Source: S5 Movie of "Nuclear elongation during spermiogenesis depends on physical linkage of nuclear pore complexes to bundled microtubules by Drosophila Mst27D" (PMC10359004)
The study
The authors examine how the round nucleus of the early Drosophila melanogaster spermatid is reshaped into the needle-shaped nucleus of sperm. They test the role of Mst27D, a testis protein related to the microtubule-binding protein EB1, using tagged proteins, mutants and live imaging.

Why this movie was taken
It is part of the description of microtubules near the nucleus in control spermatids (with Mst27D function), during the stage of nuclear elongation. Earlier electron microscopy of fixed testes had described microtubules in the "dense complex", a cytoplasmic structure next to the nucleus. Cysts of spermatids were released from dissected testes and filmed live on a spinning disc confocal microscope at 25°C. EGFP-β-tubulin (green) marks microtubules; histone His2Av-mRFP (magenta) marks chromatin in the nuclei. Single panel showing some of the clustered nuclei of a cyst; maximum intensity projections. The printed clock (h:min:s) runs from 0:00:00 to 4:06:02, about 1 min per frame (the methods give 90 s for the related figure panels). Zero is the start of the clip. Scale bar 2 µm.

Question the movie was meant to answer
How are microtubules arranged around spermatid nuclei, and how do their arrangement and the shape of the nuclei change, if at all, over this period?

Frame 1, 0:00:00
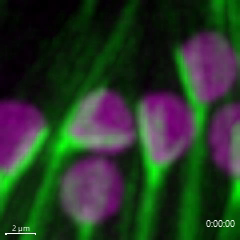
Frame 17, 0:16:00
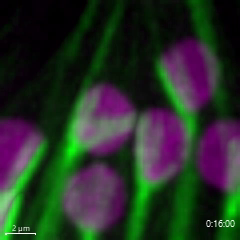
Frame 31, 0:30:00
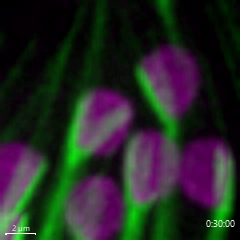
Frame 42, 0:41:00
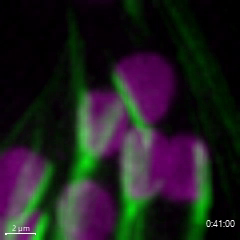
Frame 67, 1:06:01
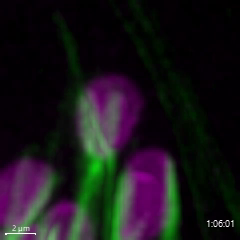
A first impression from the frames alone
Two diverging microtubule arms close into one lengthwise band. Frames: at 0:00 two thick tubulin arms leave one caudal focus at roughly 50-60°, with a tubulin-poor window between them. The angle narrows to about 25° by 1:06. The arms are near parallel with fainter tubulin between them at 2:27, and one tapering band remains at 2:34 and 2:53, with chromatin on both flanks. The V does not reopen although the head swings repeatedly. Inference: two bundles may zip or slide together on the envelope into the mature one-sided bundle, a possible step for a bundling or linker protein such as Mst27D. Rolling of the nucleus and overlap with the upper cell are the main alternatives.

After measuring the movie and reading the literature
Microtubule ribs beside sperm nucleus close together
Two microtubule arms on one fly spermatid nucleus come to lie close together within about two hours, partly because the nucleus rolls, and the paper itself describes this closing as an umbrella and pictures it.

As a round fly spermatid nucleus becomes a needle, microtubules gather in the dense complex beside it. The first reader saw two arms on one nucleus close into a band and suggested that bundles zip together, perhaps through Mst27D.

First, what speaks against this. No z-stack is available, so arm distance on the nuclear surface cannot be measured. In the same 41 minutes a neighbouring three-pronged nucleus did not close: its outer prongs stayed 61-74° apart. Narrowing is thus seen in 1 of 2 nuclei. And the V nucleus rolls: both arms shift the same way across its outline. With a circular cross-section, the true spacing around the nucleus stays at about 77-87° until 0:28, so the early drop in angle, 53° to 41°, is largely foreshortening.

What survives is later. The projected angle reaches 25° at 1:21 and 15-21° from 1:33 to 2:13. By then the two arms lie over the nucleus, where roll should spread them most, yet they are only 1.2 µm apart at 2:13 and 0.9 µm at 2:27. A rigid pair would project 1.5-2.7 and 1.4-2.7 µm apart. The gap also fills with tubulin. I therefore keep convergence as likely, about 75%, with roll as a contributor. Overlap with the upper spermatid spoils angles in frames 50-80, and the final 'single band' has a forked tip to about frame 157.

In S6, 1 of 1 array narrows from about 4.4 to 1.4 µm, after an initial widening. In S4, ribs appear to become fewer, by eye only. In the Mst27D mutant S7, nuclei show no tubulin excess over the cytoplasm (ratio 0.86-0.94 in 7 of 7 frames), whereas the same measure finds one in S4 (1.45-1.85 in 6 of 6). Contrast differs between those movies.

The finding is the paper's own. It says that the angle between ribs 'decreased (as in a closing umbrella)' and that bundles fused, citing this movie. Fig 7C appears to show this nucleus, and Fig 7H draws the model. Figs 5 and 6 and S10 do not plot the angle. PMC7765066 had described the endpoint, parallel bundles on one side of the nucleus.

Seen: arms converge in projection. Untested: zipping or sliding, and Mst27D as the bundler. Demecolcine blocks formation of the single bundle although existing microtubules are stable, so polymerization may matter. What this check adds is a caution: roll inflates the early closing in this example.

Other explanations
1. Roll of a rigid array: a real contributor, and the main cause of the apparent change to about 0:28. As the sole cause over the whole interval, about 15%: the later separations are too small for a rigid pair, given a circular cross-section and both arms on the near face. An arm passing behind the nucleus is not excluded. 
2. Overlap with the upper spermatid, or an identity swap while the two cells overlap: about 10% for the late merger. Two arms can be followed by eye to frame 134, but not with certainty in frames 50-80. 
3. Bleaching, blur or display contrast: cannot move peaks from 53° to 20°, but limited resolution may explain why one or two peaks alternate at frames 140-154. 
4. Under convergence, polymerization or selective loss rather than zipping: open. The paper's demecolcine result points to a need for polymerization.

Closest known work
PMC10359004 (source, opened): same movie, same event, same proposed mechanism. What is left as new is only numbers and the caution that roll inflates the early closing. PMC7765066 (opened, passages): perinuclear microtubules surround the nucleus and reorganize at leaf and canoe stages into parallel bundles on one side; same endpoint, no rib angle followed over time in the passages read. PMC13104979 (preprint, opened, passages): Togaram stabilizes a perinuclear microtubule cage; related structure, different question. PMC8511327 and PMC12326331: abstracts only, background.

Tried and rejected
Arcs of 1.2-2.2 µm could not separate the V arms after about frame 78. Angles in frames 50-78 discarded (neighbour's arm). Roll test at frames 15 and 42 unusable: at 15 the left arm falls outside the outline, at 42 a neighbour joins it. My earlier argument that asymmetric arm movement spoke against roll is withdrawn: both arms shift the same way across the nucleus, which is what roll of a one-sided array gives. My earlier '90-minute closure' is withdrawn as a rate, because its first part is largely roll. No nucleus in S4 was tracked.

